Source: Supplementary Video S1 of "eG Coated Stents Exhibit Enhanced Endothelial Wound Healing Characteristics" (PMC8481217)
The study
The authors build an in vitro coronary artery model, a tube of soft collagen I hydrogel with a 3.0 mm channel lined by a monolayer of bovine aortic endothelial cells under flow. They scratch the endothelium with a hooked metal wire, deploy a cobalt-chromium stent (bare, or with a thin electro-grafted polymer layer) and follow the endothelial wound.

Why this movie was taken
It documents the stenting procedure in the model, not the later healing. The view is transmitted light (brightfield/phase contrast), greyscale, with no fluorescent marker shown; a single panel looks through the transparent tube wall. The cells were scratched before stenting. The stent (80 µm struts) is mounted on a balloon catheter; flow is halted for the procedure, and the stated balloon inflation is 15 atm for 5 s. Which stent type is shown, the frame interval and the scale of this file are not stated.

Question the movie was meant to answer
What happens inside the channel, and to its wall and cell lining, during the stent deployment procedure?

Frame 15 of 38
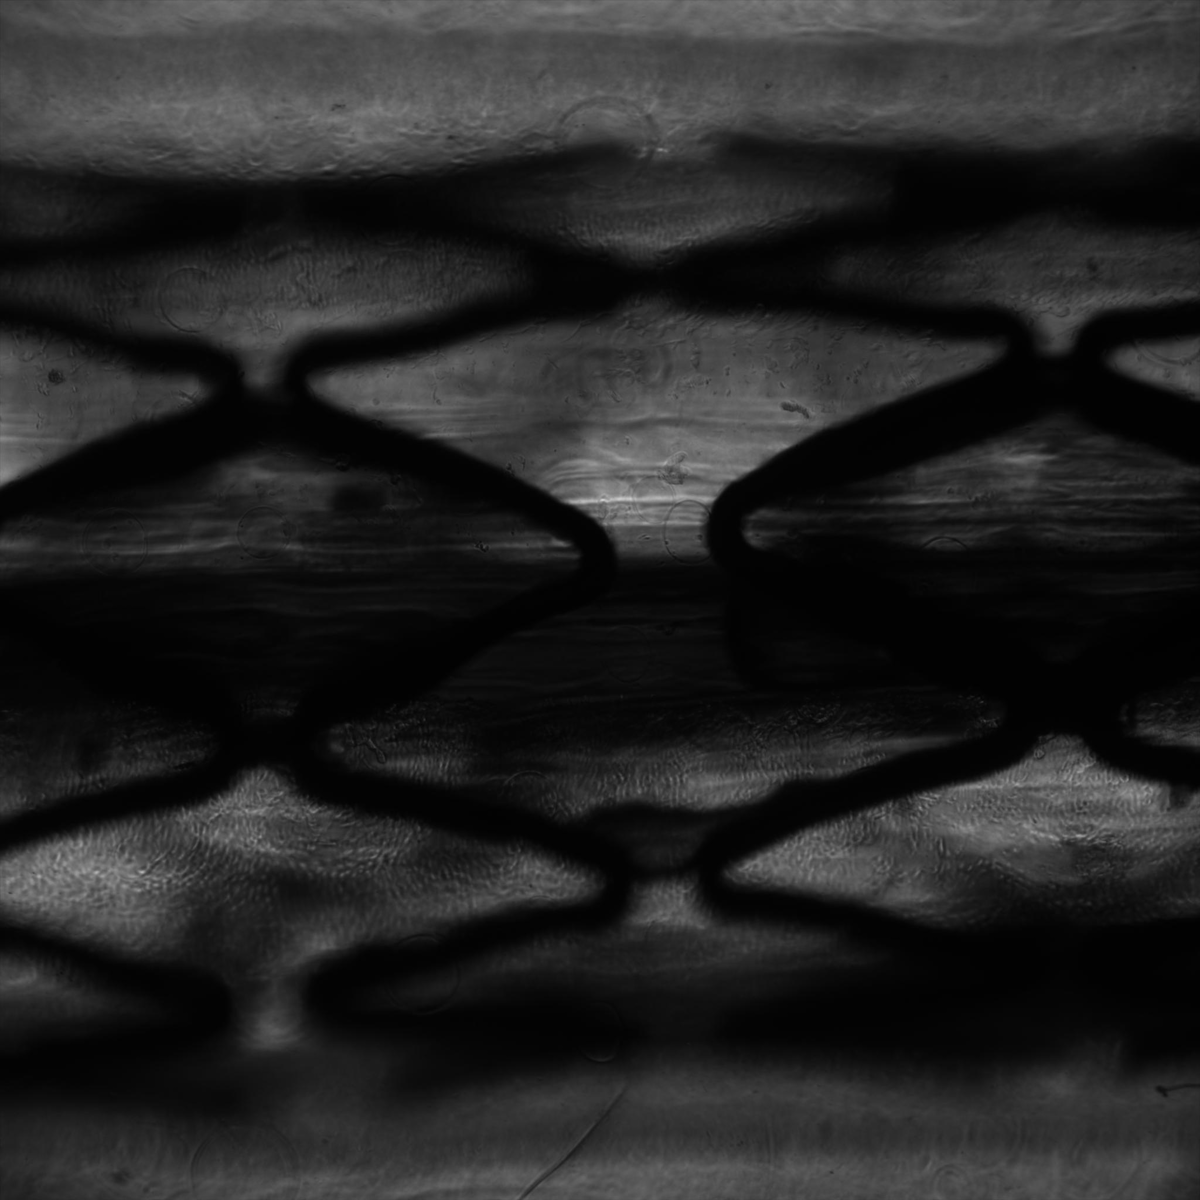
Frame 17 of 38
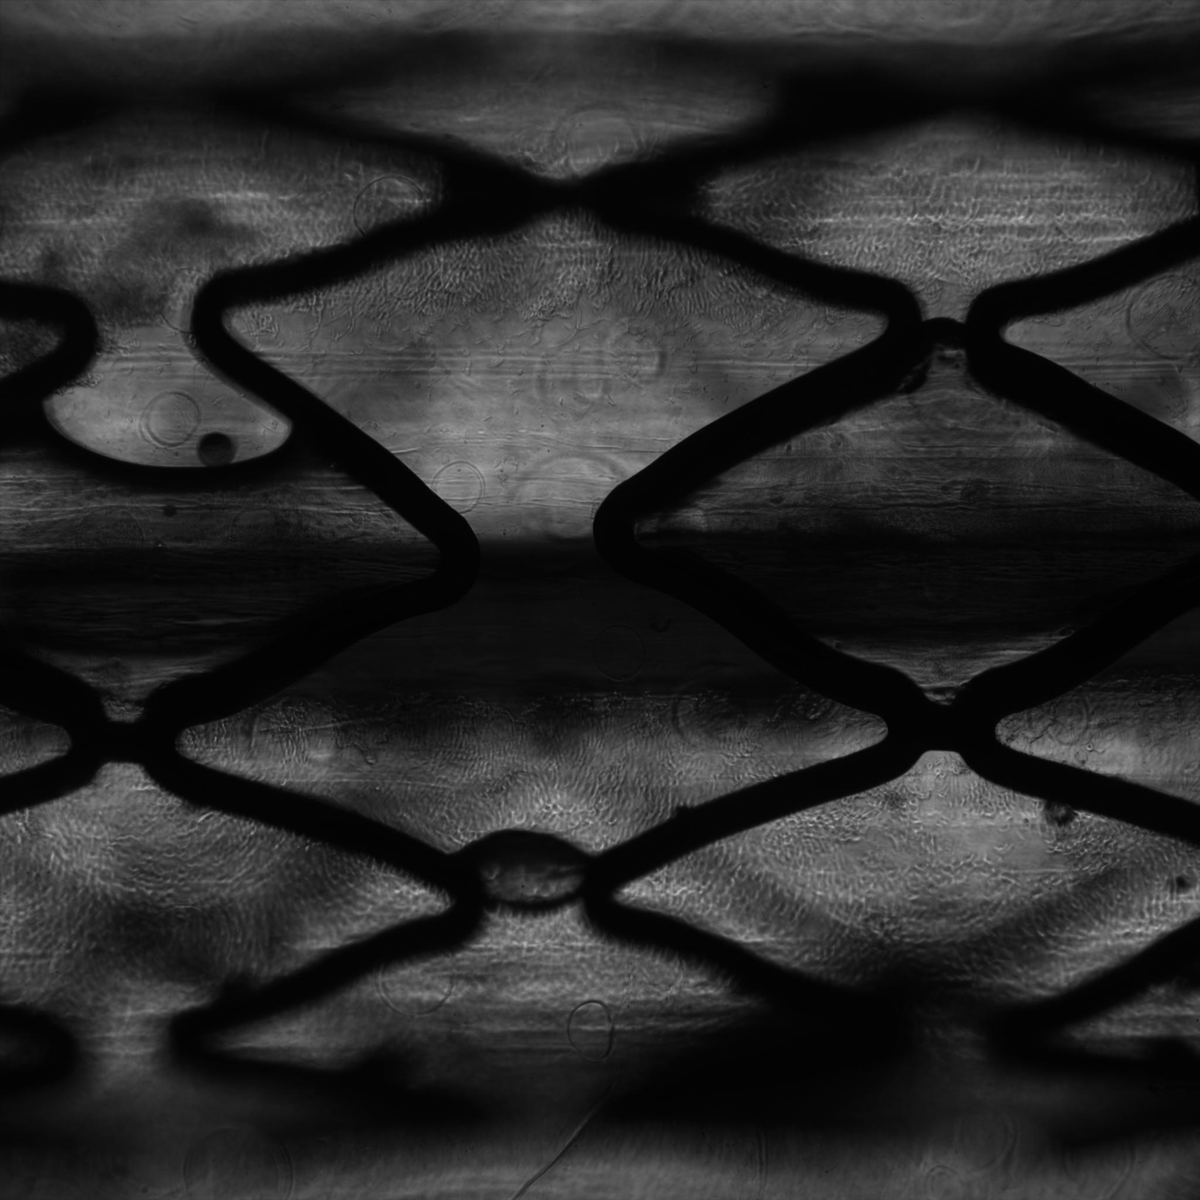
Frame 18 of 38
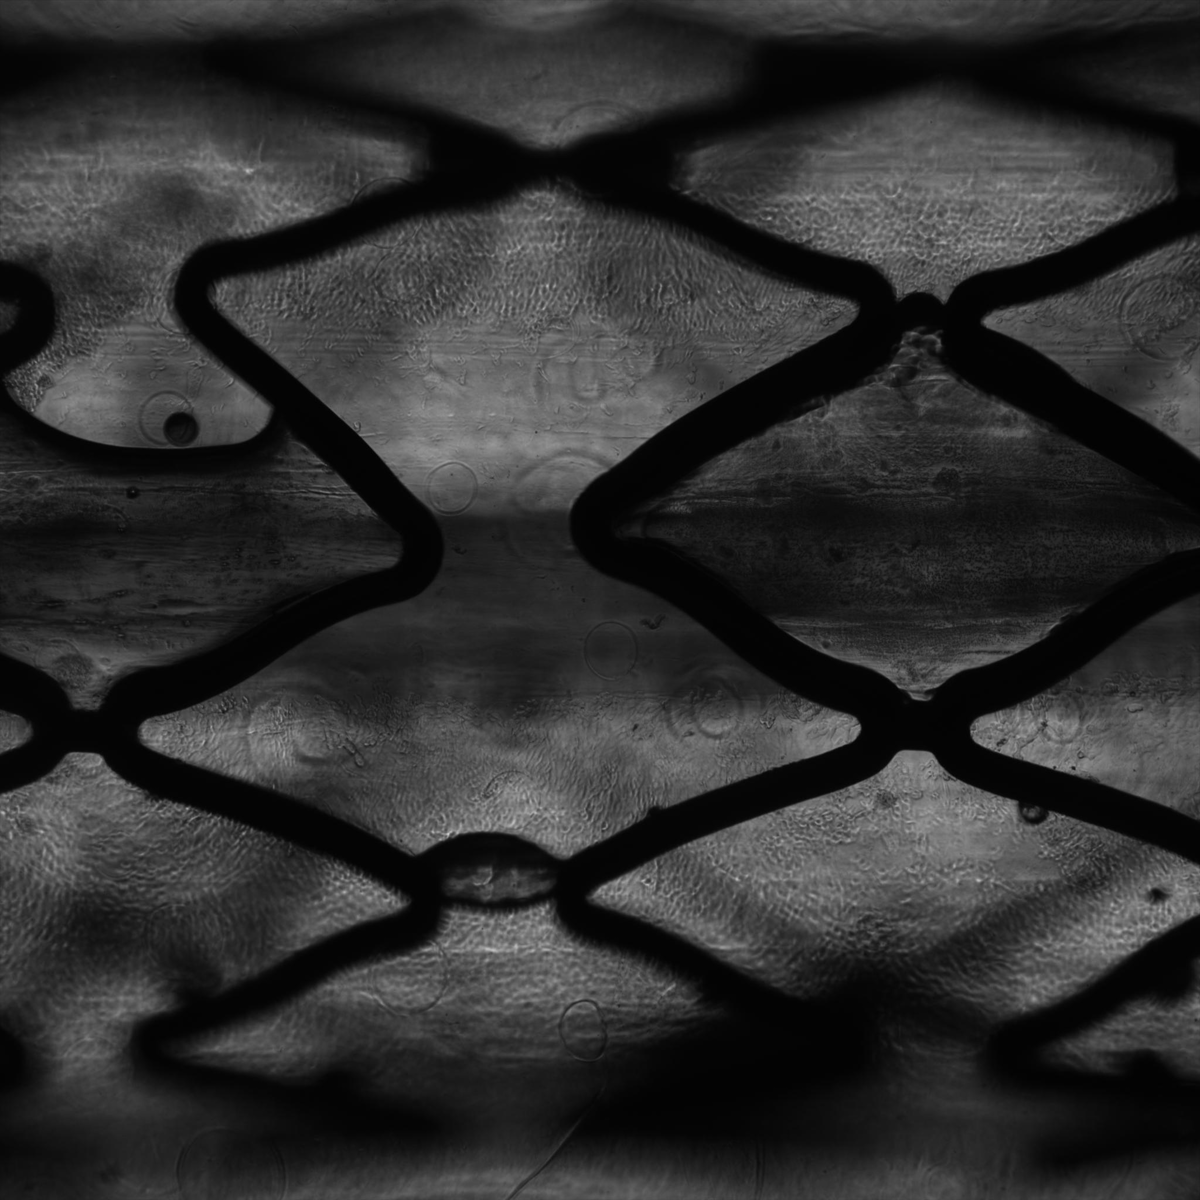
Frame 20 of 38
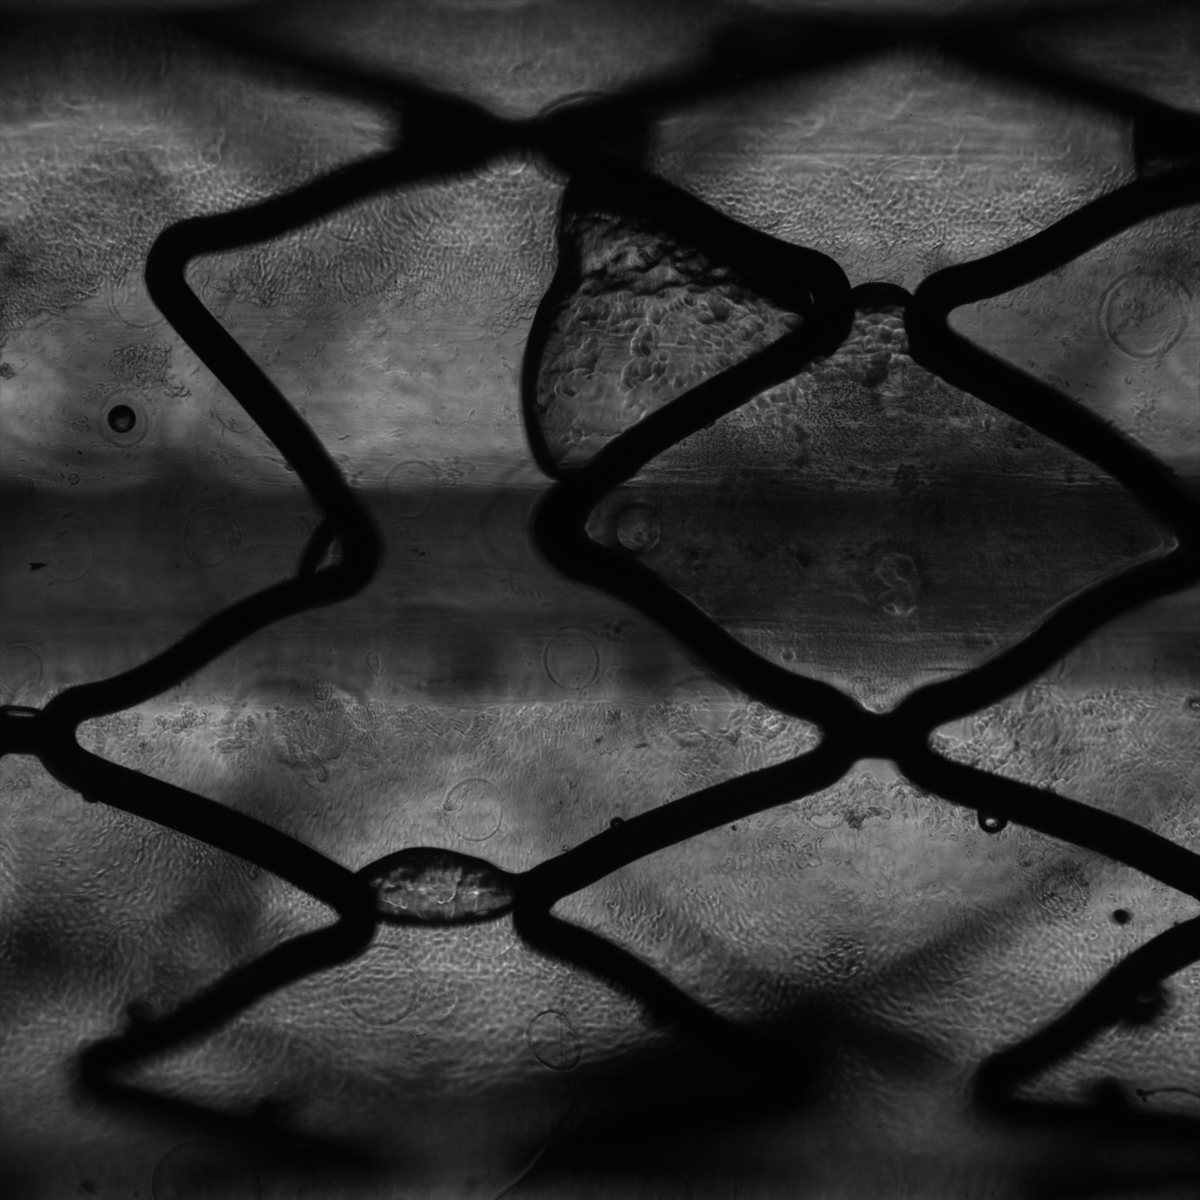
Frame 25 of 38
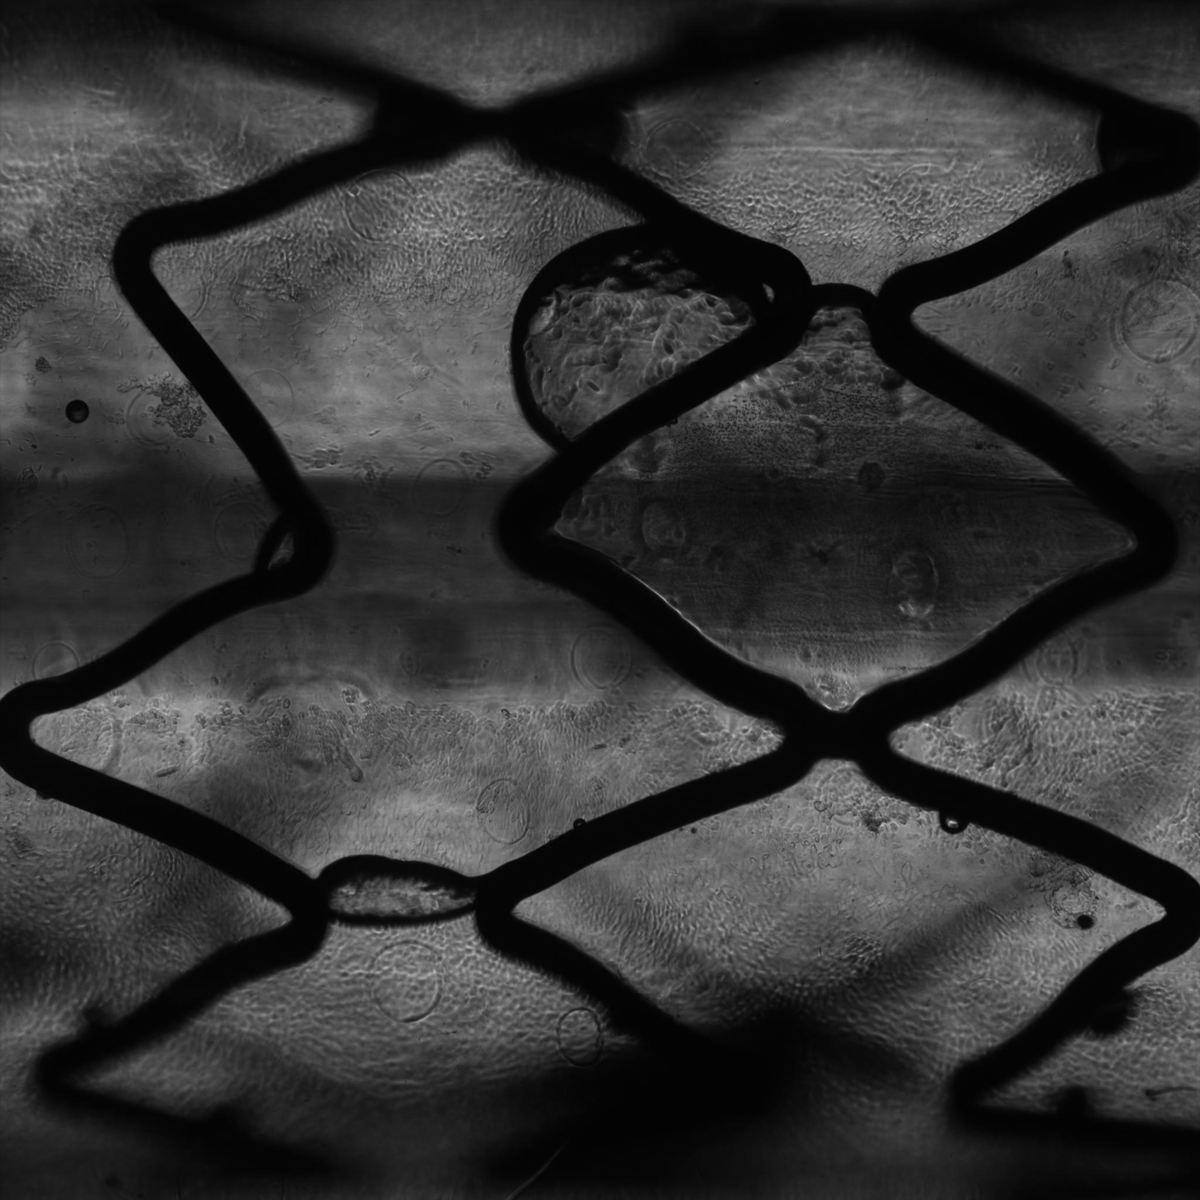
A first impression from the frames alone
Packed cells persist where struts have slid, with no obvious strut-shaped bare tracks. Seen: struts move along the channel while gel defects move less or the other way. Cobblestoned cells are still visible between struts and where struts have moved off, and the two wound margins remain about 1.1 mm apart. Established: stent deployment is usually expected to denude or crush cells under struts. Inference: the soft collagen may let struts indent and slip over a fluid film, spreading load so that the sheet survives mechanically. The cells could still be dead but attached.

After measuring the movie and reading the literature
Cell lining largely stays where stent struts slid
In one recording of a stent expanded in a soft collagen "artery", struts slid about half a millimetre and cell-like texture remained on the ground they crossed in two of three regions tested, as the authors' methods section would lead one to expect, but whether those cells were alive or slightly thinned was not tested.

The claim needs three tests that these files cannot give: cell viability, strut-to-cell contact in depth, and a stiffer wall for comparison. What follows is one deployment in one field, read through texture.

The movie shows a scratched endothelium in a collagen tube before, during and after stenting. The first reader noticed packed cells where struts had slid. That is partly right.

The stent does slide. Its lower node moves about 225 px left, then 255 px right, and a second node agrees on the return. Gel landmarks move at most about 45 px and come back, with a few weak contrary matches judged false. Net slip is roughly 0.55-0.65 mm each way, using the 3 mm channel as the ruler. The return path covers 60-80% of the open sheet. In 2 of 3 bands, swept ground reads 0.064-0.081, above a pasted strut-width bare strip at 0.051-0.055 and bare wound at about 0.03. Fully bare tracks are therefore unlikely there. But swept ground is weaker than unswept in 8 of 9 comparisons, by 1-17%, and normalising to the starting texture gives 7 of 9, by up to 26%. Some thinning by struts is possible. In the third band, beside the wound, swept ground reads 0.045-0.050 and bare ground cannot be excluded.

Two corrections. The wound's upper margin retreated about 0.2 mm while the catheter was being placed, before inflation; afterwards the gap stayed near 1.0-1.1 mm. And the third band is itself a new feature: a strip about 0.3 mm wide that loses fine texture from frames 18-20 on, follows the tissue and not the struts, and is nearly as weak in unswept as in swept ground. Simple geometry says a wider wall would bring it into focus, where contrast is low, but its fine-to-coarse ratio fell, so partial cell loss or flattening remains possible.

The explanation, a soft wall sharing the load, is stated in the source paper's Methods, and is why the authors scratched the cells first. It is not demonstrated by this movie. The paper does not register cells to strut paths or mention slip; Figures 3, 4 and 6 do not either. In rabbit artery, denudation is at the centre of stent cells; in a polymer vessel mimic the stented region lost almost all its lining. The fluid film and cell survival are untested. Movie S2 starts after stenting and cannot test slip. The result is ordinary and already stated in general terms; what is added is a slip distance, a texture comparison with a mixed outcome, and the time of wound widening.

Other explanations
A. Struts slid without pressing on the lining, because the stent was not fully apposed during slip (about 25%, can act together with compliance). For: the deflation and withdrawal stroke is when the stent is loose enough to move. Against: struts and cells are sharp in the same focal plane, and the paper says apposition was checked in brightfield. No depth data.
B. Cells attached but dead, or partly stripped (cannot be excluded). For: 8 of 9 comparisons lower on swept ground. No viability marker.
C. The low-texture strip beside the wound: focus change as the wall radius grew (about 60%) or real partial denudation or flattening (about 40%). For focus: with R going from 1.5 to 1.65 mm and a fixed focal plane at the old wall bottom, geometry puts the in-focus line near y=790 (inference); cell-like outlines remain in places. Against focus: the fine-to-coarse ratio fell from 2.04 to 1.20 and some patches look cell-poor. Balloon shadow inflates texture in frames 15-18, so onset timing is weak.
D. Wound widening caused by stent expansion: rejected, it is complete by frames 5-6.

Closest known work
PMC8481217 (opened; the source) is the nearest: same system, same general conclusion and mechanism in words. Left as new: only the registration of cell texture to strut paths in one movie, the slip distance, and the catheter-time widening.
PMC8553954 (opened, in part): stented rabbit iliac arteries; cells sheltered near strut borders and lost at the centre of each stent cell, attributed to hoop stress. Same: loss does not follow direct strut contact. Differs: stiffer artery, stained en face, repeating loss between struts, which was not evident here.
PMC6594592 (passages read): stent in a blood vessel mimic on a polymer scaffold; almost no endothelial lining in the stented region. Opposite outcome, different wall.
PMC5157135 (search listing only, not opened): states that deployment denudes endothelium.
The authors' earlier model paper (their reference 3) was not found in the search.

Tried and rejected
Tracking bubbles through the shaded balloon frames: most templates failed, so few landmarks carry the gel motion. A first tracking script returned nothing. A first texture map filtered across colour channels and crashed; redone on grey images. Strut halo as the cause of the low-texture strip: rejected, because it follows tissue and persists far from struts. Stent expansion as the cause of wound widening: rejected. Fine/coarse ratio to separate focus from cell loss: undecided, and it leans against focus. My first wording, "no consistent" swept/unswept difference, was withdrawn: 8 of 9 comparisons are lower on swept ground.

